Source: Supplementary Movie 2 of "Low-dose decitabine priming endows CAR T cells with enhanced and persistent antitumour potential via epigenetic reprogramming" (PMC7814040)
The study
The authors make human T cells carrying a chimeric antigen receptor (CAR) against CD19, with or without brief low-dose decitabine, a DNA methyltransferase inhibitor (10 nM, 24 h), and compare how they act on tumour cells in culture and in mice.

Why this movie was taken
It is the treated half of a pair; Movie 1 shows untreated CAR T cells. Decitabine-treated CAR T cells (dCAR T) are cultured with Raji cells (human CD19-positive Burkitt lymphoma line) at one T cell per 30 Raji cells. Single panel, phase contrast plus fluorescence, IncuCyte S3, 37 °C. Green: nuclear label of the T cells. Red: dead cells. The dyes are reported inconsistently (green: "nuclear-restricted RFP" or NucLight Green; red: Yoyo3 or Annexin V Red). Images every 2 h; the description says 64 h, but the printed clock runs from 0 to 3 days. Many of the video's frames are repeats. Scale bar 400 µm; printed field about 1.46 × 1.03 mm.

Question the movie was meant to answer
When few treated CAR T cells are placed among many Raji cells, what happens to both populations over time, and how much cell death is seen, when and where?

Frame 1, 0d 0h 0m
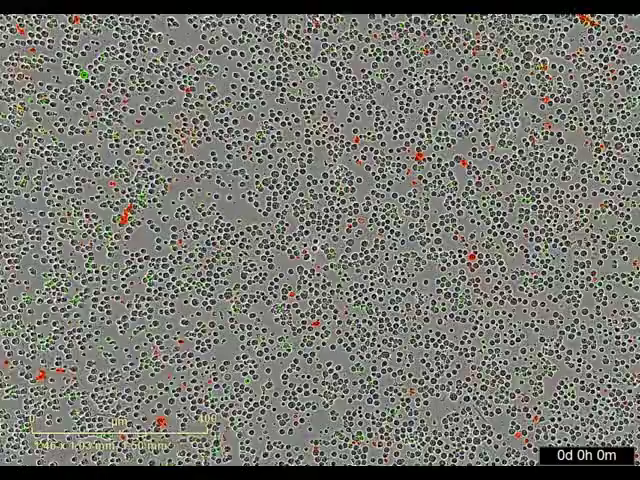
Raji cells are a B-lymphoma line that grows in suspension, dividing roughly once a day in healthy culture, and they carry CD19 on their surface. The T cells among them bear a CAR that binds CD19 directly, without needing MHC. Binding normally triggers an immune synapse, release of perforin and granzymes into the target, cytokine secretion and T-cell division. At one T cell per 30 Raji cells, a single round of killing cannot clear the tumour: each T cell must kill repeatedly, multiply, or both, while the Raji cells are also dividing. Brief decitabine exposure inhibits DNA methyltransferase, so newly copied DNA loses methylation, which may help T cells keep their proliferative and effector programmes; this assay tests whether that endurance shows.

At time zero the contest has hardly begun. Round, smooth-edged Raji cells lie singly or in loose contact across most of the field, without the tight clusters that activated T cells often form with their targets. T-cell nuclear label is sparse and mostly faint, fitting the low seeding ratio, though too weak here to count. The death dye marks only scattered cells and a few small clumps, probably cells that died during culture or handling, so this is the baseline for later killing.

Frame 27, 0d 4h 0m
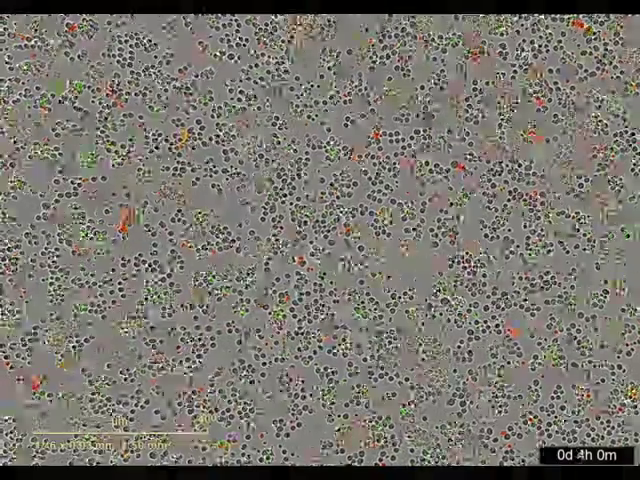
The cells are changing from an evenly settled layer into small groups, the first step that brings T cells and targets into lasting contact. By 2 h the Raji cells have drawn together into chains and clumps of roughly a handful to a few tens of cells, opening bare lanes between them, and this arrangement persists at 4 h. T-cell nuclear label lies within or beside several of these clumps, which would fit CAR-CD19 contacts, but many clumps show no clear label. Raji cells probably also stick to one another, as B-lymphoma lines often do through LFA-1 and ICAM-1, and settling or drift may add to the gathering.

Killing has not visibly spread. Dead cells are still scattered, with some small new spots by 2 h but no dying zone around the T cells. Individual granule-mediated kills can take minutes to hours, so a few may be included, but so few T cells would barely dent this population. Compression at 4 h hides cells, so the emptier look is not evidence of Raji loss.

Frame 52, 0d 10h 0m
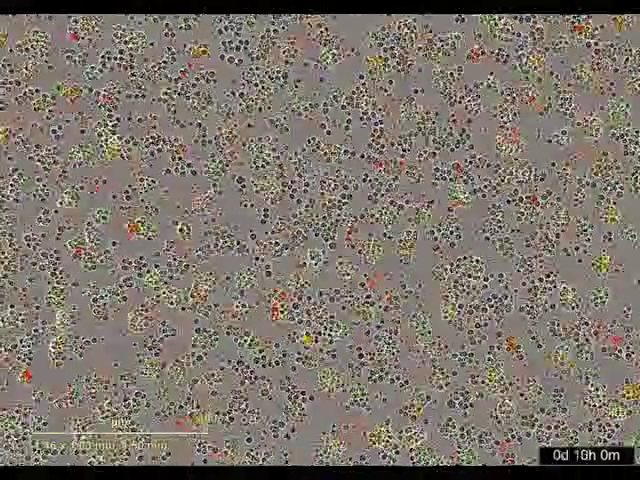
The Raji cells keep gathering into larger, rounder aggregates, so most now sit in clusters of tens of cells separated by wider bare lanes. The clusters grow stepwise from 6 to 10 h, probably as small neighbouring groups drift together and their cells adhere. Raji-Raji adhesion probably contributes but does not seem to be enough: with untreated CAR T cells, in a well that started sparser and less even, Raji cells at these hours stay in loose, flat patches. The treated T cells therefore probably help, by binding several targets at once or through cytokines. IFN-γ raises ICAM-1 on several solid-tumour cell types [PMC7811529]; whether it does so on these Raji cells is not visible.

T-cell label now coincides with death-dye signal in several compact clusters. This would fit T cells killing Raji cells beside them, but dying T cells would look similar, and compression smears the two signals together. Strong death signal remains in scattered small patches covering no more of the field, about 1%, than in the first hours, and the Raji population shows no obvious loss. Any killing is therefore still local and small against 30 targets per T cell. T-cell expansion is not evident either; after activation, first divisions commonly take about a day.

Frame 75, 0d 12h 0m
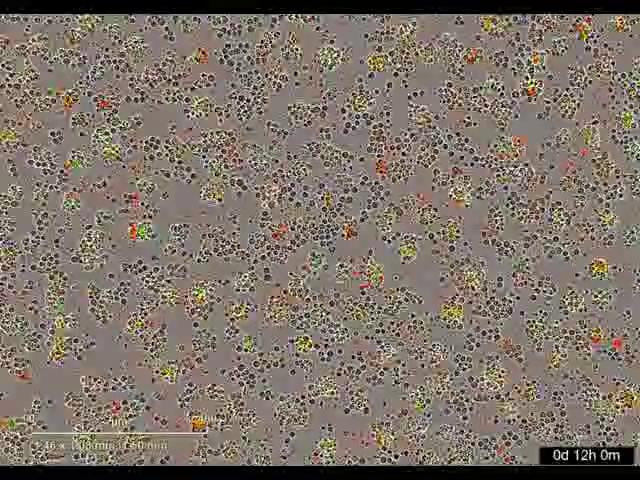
The T cells and dying cells now meet more clearly in small, compact clusters, as expected if CAR T cells kill by direct contact and stay among their targets. In one cluster, strong T-cell label lies immediately beside a patch of death-dye signal, where two hours earlier the dead cells had little distinct T-cell label next to them. Several other tight clusters show the two signals mixed more strongly than before. Perforin and granzyme delivery across synapses would produce this pattern, but T-cell death or compression smearing the signals together could too.

Death is not simply accumulating: new patches appear while a prominent one near the centre of the field fades, probably because dead cells drift, disperse or lose dye. Most Raji cells remain round, smooth-edged and unstained, and their clusters are still abundant, so any killing is still far too small to thin the population. Brighter T-cell label in a few clusters probably reflects gathering, since no T-cell division can be followed.

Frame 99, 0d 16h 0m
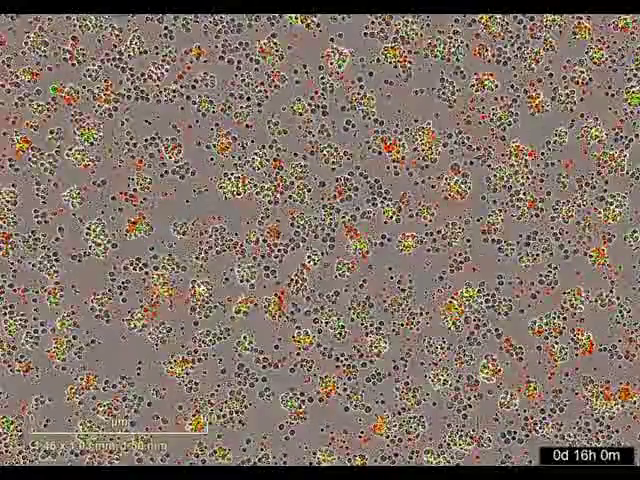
Killing now widens from isolated contacts to many sites at once. The death-stained area about doubles between 12 and 14 h, in images of similar clarity, and is roughly three times its 12 h extent, near 5% of the field, by 16 h. It then marks many clusters across the field, often mixed with or beside T-cell label, and numerous single spots lie between clusters. This fits dispersed CAR T cells each attacking the Raji cells around them, rather than a front advancing from one place. With untreated CAR T cells the stained area stays below 0.5% over these hours, so ordinary culture death or dye exposure does not explain the rise. Death dye can lag a lethal hit by hours, so the first of these cells were probably struck before 12 h. The small stained spots in the lanes may be dead cells or apoptotic fragments shed from clusters, and dying T cells could contribute.

The 16 h image is sharper, which exaggerates the last step but not the onset by 14 h. Most Raji cells remain unstained and clustered, so the tumour population persists. T-cell label shows in more clusters, but gathering, early division and better image clarity cannot be separated.

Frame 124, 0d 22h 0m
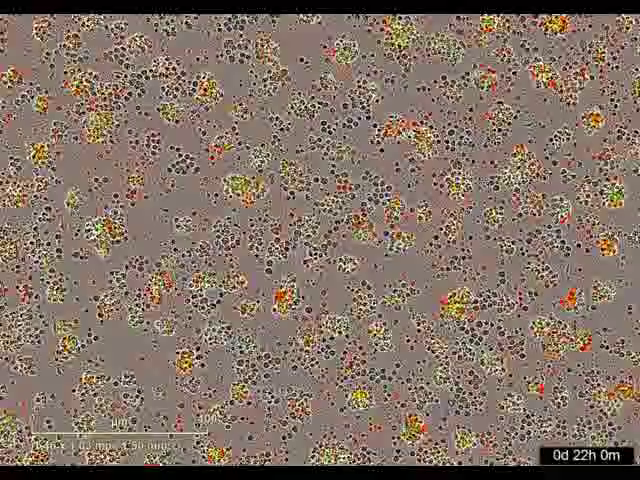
Killing continues inside clusters and begins to hold back the Raji population. Death-stained area seems to dip at 18 and 20 h, when compression hides single spots, but by the clearest 22 h view it covers slightly more than at 16 h, so the earlier widening has slowed rather than reversed. The signal sits mainly in compact clusters, mixed with or beside T-cell label. A few of these clusters keep both signals throughout, as expected if CAR T cells stay among their targets and kill in series, though long-lasting corpses or dying T cells would look similar. Some neighbouring groups have also drawn into larger aggregates, which may bring fresh Raji cells within reach of T cells already there.

Most cells remain unstained, but the Raji cells are not gaining ground: no lanes are filling, and large round cells that can be told apart become fewer, although packing hides some. With untreated CAR T cells, the layer thickens and spreads over the same hours. Raji division therefore probably replaces only part of the losses here. T-cell label shows no clear expansion, although the first divisions could be under way.

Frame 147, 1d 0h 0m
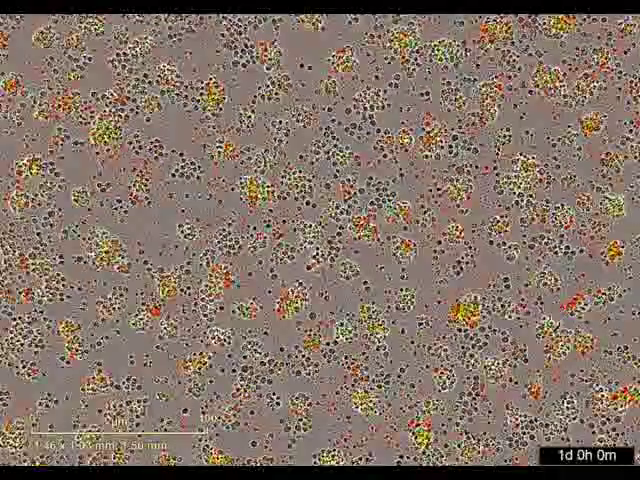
Local killing continues through the first day: CAR T cells remain embedded in Raji clusters, and death is redistributed among those clusters without clearly rising over these two hours. One large cluster right of centre, labelled for both T cells and death at 22 h, keeps both signals at slightly higher strength, as expected if resident T cells kill successive neighbours. In another, below and left of centre, concentrated death signal becomes weaker and more spread out, while fresh patches appear in nearby groups. This turnover probably combines new kills with corpses breaking up or shifting as clusters rearrange; dying T cells could contribute.

Unstained cells still dominate, but the bare lanes have not filled, although a healthy culture would roughly double in a day. With untreated CAR T cells, Raji cells starting from a sparser layer cover about 91% of the field by now, up from about 87%, while here cover has fallen from nearly complete to about 84%. Clustering accounts for part of that fall, but killing probably offsets much of the growth as well. T-cell label is compact in several clusters, without clear evidence of expansion.

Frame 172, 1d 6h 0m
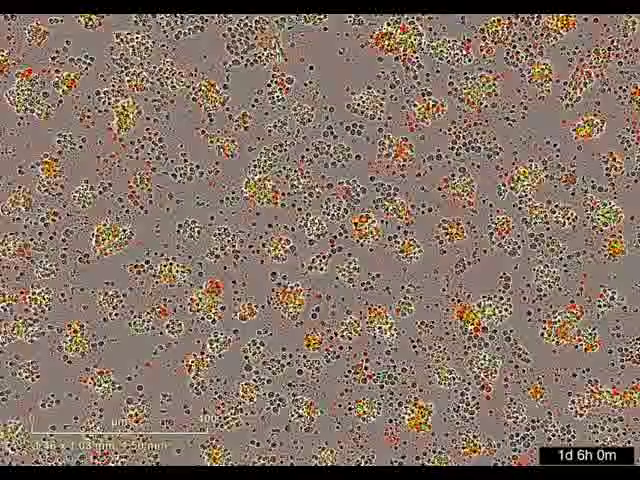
Killing reaches more Raji clusters, though it still falls well short of clearing the tumour. Death-stained area rises from 2 to 6 h into the second day, and at 6 h it is about a third larger than at 16 h on the first day, in images of similar clarity. By 4 h the dye marks many clusters and numerous single cells between them, and at 6 h it remains in many compact clusters, often mixed with T-cell label. CAR T cells killing in place would produce this pattern, with dying T cells a possible contributor. Death remains below 1% of the field with untreated CAR T cells, so culture age alone does not explain it.

Clusters also keep merging. Toward the lower right, separate stained groups join into one larger, lobed aggregate, while the persistently stained cluster right of centre now abuts a largely unstained Raji group. Such contacts probably supply resident T cells with fresh CD19-positive targets. Unstained cells still predominate, and T-cell expansion cannot be separated from gathering.

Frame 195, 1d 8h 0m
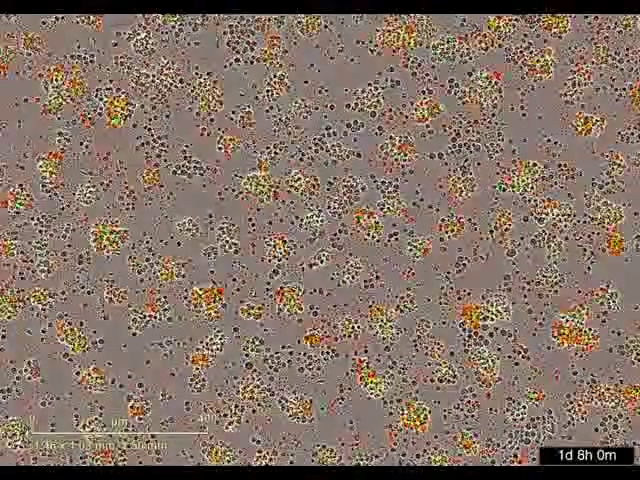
CAR T cells and their targets are still reorganising into tighter groups, but killing does not clearly rise across the culture over these two hours. Toward the lower right, the lobes of one irregular cluster have drawn into a compact mass with concentrated death-dye signal. Below centre, a loose group with little stain has become a dense cluster carrying both T-cell label and death signal. T-cell motility and adhesion probably help pull such groups together, but gathering of cells already dead could also concentrate the stain without new kills.

The stained cluster right of centre still abuts its Raji neighbours, which remain largely unstained. Contact between the groups has therefore not produced a visible wave of death in two hours, probably because the few T cells must reach targets individually and dye uptake lags the lethal hit. A large stained cluster near the top has meanwhile become more diffuse, so death signal is being redistributed as well as added. Unstained Raji cells remain abundant, and T-cell expansion is still unresolved.

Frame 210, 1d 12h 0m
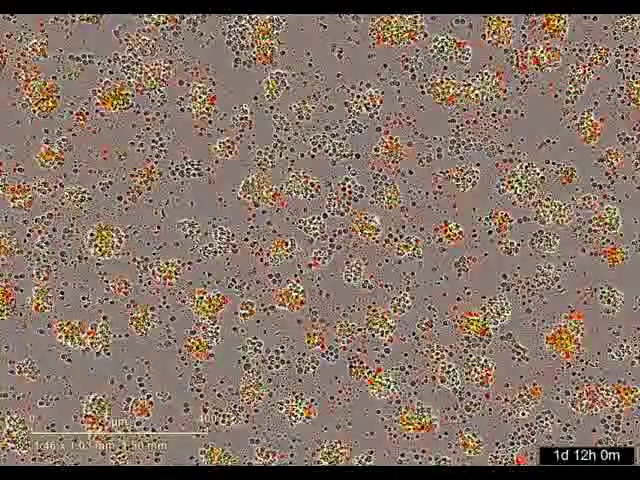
CAR T cells and Raji cells keep consolidating into fewer, denser aggregates, and this brings some lightly stained Raji groups against clusters where death is already concentrated. Toward the upper left, stained neighbours draw into one compact mass, while the cluster beside them comes to abut a Raji group that now carries diffuse death signal. Resident T cells probably reach fresh targets this way, although corpses carried in during the merger would look similar.

Contact alone still does not ensure killing: the Raji cells touching the persistently stained cluster right of centre remain largely unmarked after four more hours. T cells may not have entered that group, or the dye may lag their hits. Left of centre, a cluster loses much of its death signal but keeps T-cell label, perhaps as corpses break up or are shed. Such local losses mask a slow gain: death-stained area edges up by about a fifth over these four hours. Unstained cells remain abundant, and tighter packing can explain brighter T-cell label without expansion.

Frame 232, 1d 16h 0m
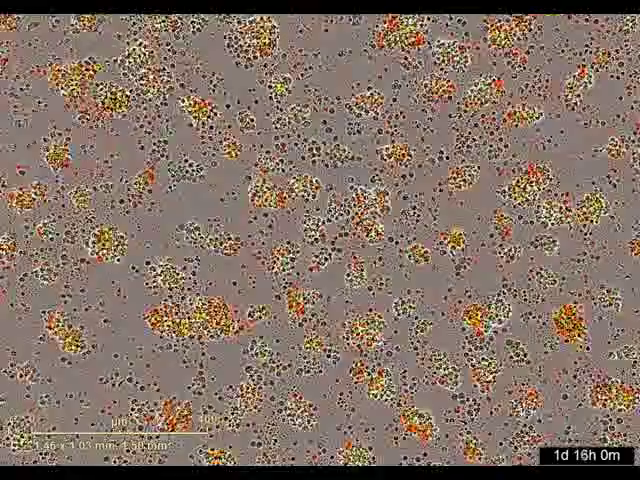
Killing steps up where T cells are already in place. Death-stained area at 14 h reaches about 8% of the field, roughly a third more than at 6 h in images of similar clarity, and it stays above the 12 h level at 16 h. Toward the right edge of the upper half, one cluster already carries strong T-cell label at 10 and 12 h with few dead cells, mostly along one side; by 14 h dead cells lie through more of it and beside it. T-cell label coming before death is the order expected of killing by resident CAR T cells, although dying T cells could add to the signal. The smaller Raji group to its left gains only a little stain. T-cell division could contribute by this age, but cannot be resolved.

Mergers continue in parallel. Left of and below centre, stained clusters first line up, then lie in one elongated aggregate by 16 h, while at lower left two groups become a mass rich in death signal. Merging alone could concentrate stain there.

The Raji group beside the persistently stained cluster right of centre still mostly survives. Unstained cells remain common, and the wider lanes probably reflect both aggregation and tumour loss.

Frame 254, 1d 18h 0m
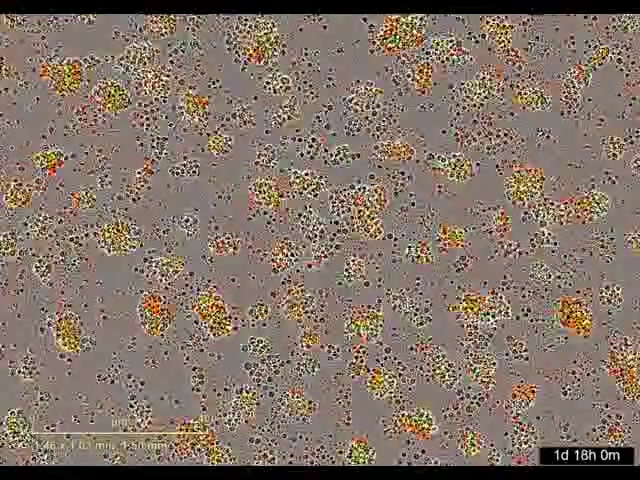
The aggregates are dynamic: cells can part as well as join. Left of and below centre, the elongated aggregate has separated into two compact clusters, each keeping T-cell label and death signal, so its halves were held only by loose, reversible contact. Cells within each half probably adhere to one another more strongly than across the junction, and dying cells there or fluid movement could have helped it part. Separation could carry T cells to new neighbours, though no fresh contacts result yet. In the upper right, by contrast, two adjoining groups draw into one elongated mass.

Death-stained area falls back by roughly a fifth: the death-rich mass at lower left and a small cluster just left of centre both become more diffuse, probably as corpses disperse or lose dye faster than new ones appear. The stain therefore shows the balance of killing and corpse loss, not a running total. T-cell label stands out in several clusters, but expansion is still unproven. Beside the persistently stained cluster right of centre, many Raji cells still remain unmarked.

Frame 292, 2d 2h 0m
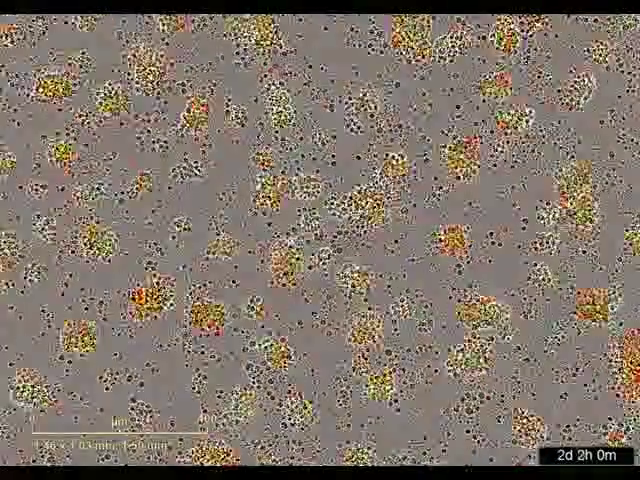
CAR T cells and Raji cells are still consolidating into mixed aggregates, and by two days T-cell label and death signal occupy most of the larger clusters. Right of centre, two small stained neighbours join by 22 h into one cluster with dead cells around its rim. In the upper right, a large stained cluster and the elongated Raji-rich group beside it stay distinct at 0 h but form one mass by 2 h. Such mergers probably give resident T cells fresh targets, though they also pool existing corpses. The two clusters that parted below and left of centre remain separate.

The tumour now looks thinned. Cells cover only about three quarters of the field, against almost all of it with untreated CAR T cells, and most isolated lane cells are much smaller than the Raji cells of the first hours. They are probably T cells, shrunken cells or remnants as well as some Raji cells; their T-cell label is too weak to decide. Few of them carry death dye any longer, so loose corpses have probably broken up, lost dye or been gathered into aggregates. Death in the clusters stays roughly level, and the flatter 2 h view is compression. Larger Raji cells persist in small, lightly stained groups, so control is still incomplete. T-cell division probably contributes to the widespread label, but gathering could explain it.

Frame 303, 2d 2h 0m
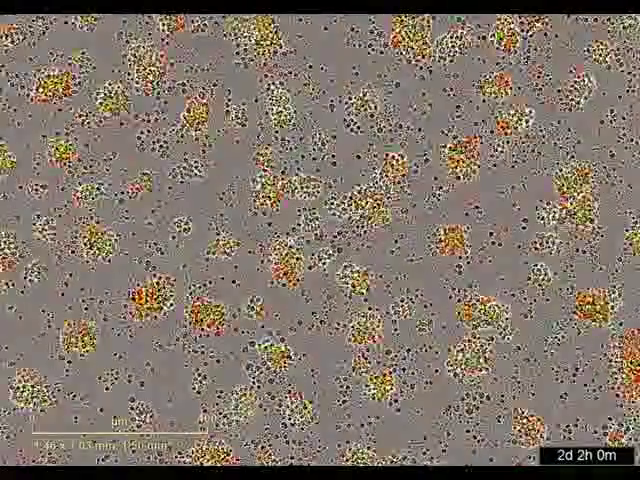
The culture has not advanced: the clock still reads 2 h into the third day, so the stronger death signal comes from the same time point less heavily compressed and records no new killing.

Dead cells now separate better from T-cell label. In several clusters they form patches along one side or around the rim, next to T-cell label, including a small group left of centre. This fits T cells killing neighbouring Raji cells, with corpses probably collecting or being pushed out at the edge, though poor dye penetration into dense cores or dying T cells could give a similar pattern. Several small Raji groups between the larger clusters still carry almost no label of either kind, so survivors are probably those that T cells have not yet reached.

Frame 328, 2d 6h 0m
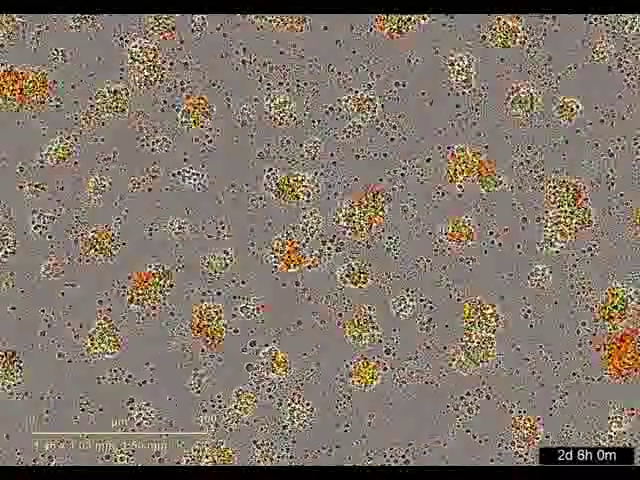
CAR T cells and Raji cells are still drawing into fewer, larger mixed masses, and the strongest death signal now lies in masses at the edges of the field. By 4 h, two stained clusters near the centre have joined. The lobed cluster to the right has rounded up with a lightly stained neighbour, and T-cell label sits directly beside dead cells along its outer side, as expected if T cells kill their neighbours. In the latest image, whose clock reads 8 h, two clusters below it abut in one column. At the right edge, a stained cluster now touches the death-rich mass, and another death-rich mass lies at the left edge.

Away from the edges death signal stays level through these six hours, so the gain there probably reflects cells and pooled corpses moving into view as much as new killing. A small Raji group between the right-hand clusters stays intact and almost unlabelled throughout, consistent with survivors being those T cells have not reached. Such groups show that control is still incomplete. The many unstained single cells in the lanes are mostly too small to be taken for healthy Raji cells and may include T cells; T-cell expansion is unproven.

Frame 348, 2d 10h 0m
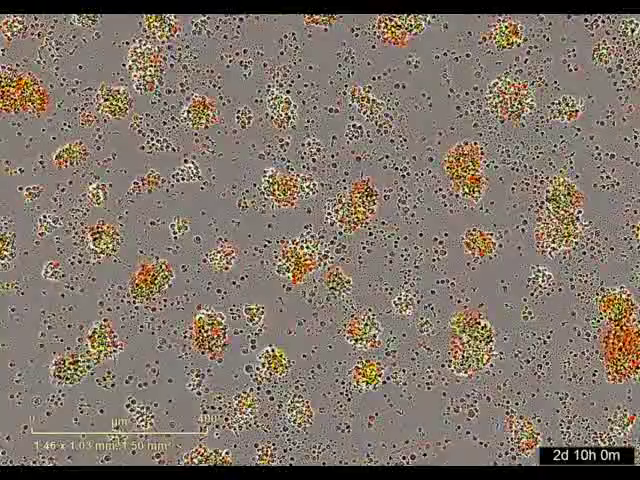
CAR T cells and Raji cells keep rearranging into shared masses, bringing surviving Raji cells directly against sites of death. Between 8 and 10 h, the two abutting clusters in the lower-right column merge into one oval mass, with dead cells mainly along its outer side and top. The death-rich cluster left of centre gains a largely unstained Raji mantle, probably the group that lay just above it. At lower left, a mixed cluster, probably the one previously at the left edge, now bridges to its neighbour.

Death dye is also scattered through an enlarged upper-right cluster that was only lightly stained. No death-rich group visibly joined it, so local killing is likely, although dying T cells could contribute. Death signal also rises by about a sixth across the field away from its edges, in images of similar clarity.

The small Raji group between the right-hand clusters still survives almost unlabelled, so tumour control is incomplete. Most single cells in the lanes, by contrast, have dark cores of about 5 µm, far smaller than the Raji cells at the start, and few carry death dye. They are probably T cells, shrunken cells or remnants rather than a reserve of healthy Raji cells. Widespread T-cell label fits expansion, but crowding prevents a count.

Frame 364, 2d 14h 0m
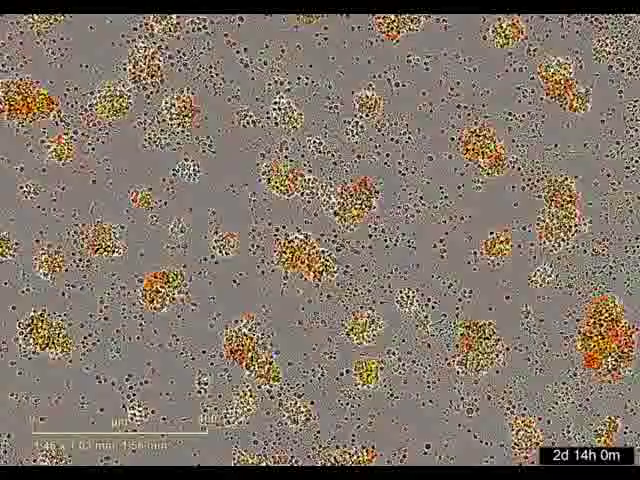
CAR T cells and Raji cells are still pooling into shared aggregates, where T cells already present can reach new targets. In the upper right, the cluster with scattered dead cells meets its smaller, lightly stained neighbour by 12 h and becomes one elongated mass, its death signal now concentrated in a band. Compaction alone could produce that band, though killing at the new junction may add to it. Stained pairs at the centre and to its lower left also join by 12 h and tighten by 14 h, as cells probably adhere first and then compact. The two bridged clusters at lower left fuse as well.

Contact remains reversible: two mixed clusters at the left touch at 12 h but have parted again by 14 h. The small Raji group between the right-hand clusters persists with little label, so control remains incomplete; the cells filling the lanes are mostly small and unstained and may be T cells or remnants. Death signal grows mainly near the field's edges, above all in the right-edge mass, where arriving cells may account for much of it; elsewhere it changes little. T-cell expansion remains unproven.

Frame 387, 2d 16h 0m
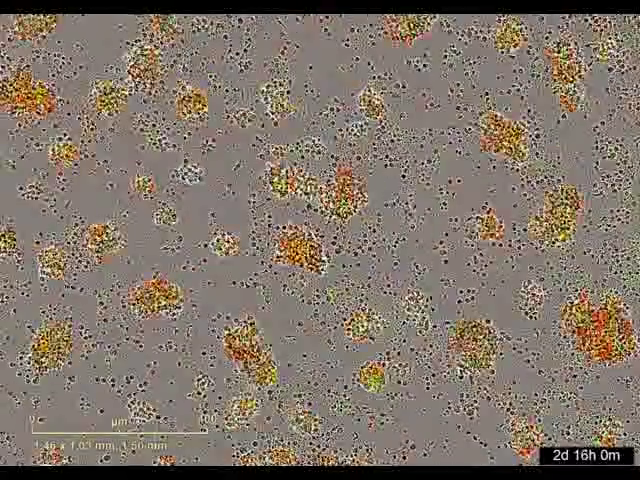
CAR T cells and Raji cells go on remodelling their shared aggregates, and some Raji cells are left out of them. In the upper left, a loosely attached, mixed group tightens into a compact cluster with stronger T-cell label and death signal, while the unstained Raji cells along its lower side remain behind as small separate groups. Compaction probably explains much of the stronger signal, though local killing may add to it. At the centre, two mixed clusters draw closer across a Raji bridge that remains largely unstained, so T cells on both sides could reach fresh targets.

The death-rich mass at the right edge changes from an upright oval to a broader, lobed form, with dead cells now concentrated through its middle; internal rearrangement could do this without new kills. Death weakens in the mass above it.

The small Raji group between the right-hand clusters survives but loosens. Left of centre, another unlabelled group tightens, which supports Raji cells adhering without T cells. These groups keep control incomplete, while the single unstained cells in the lanes are mostly too small to count as intact Raji cells.

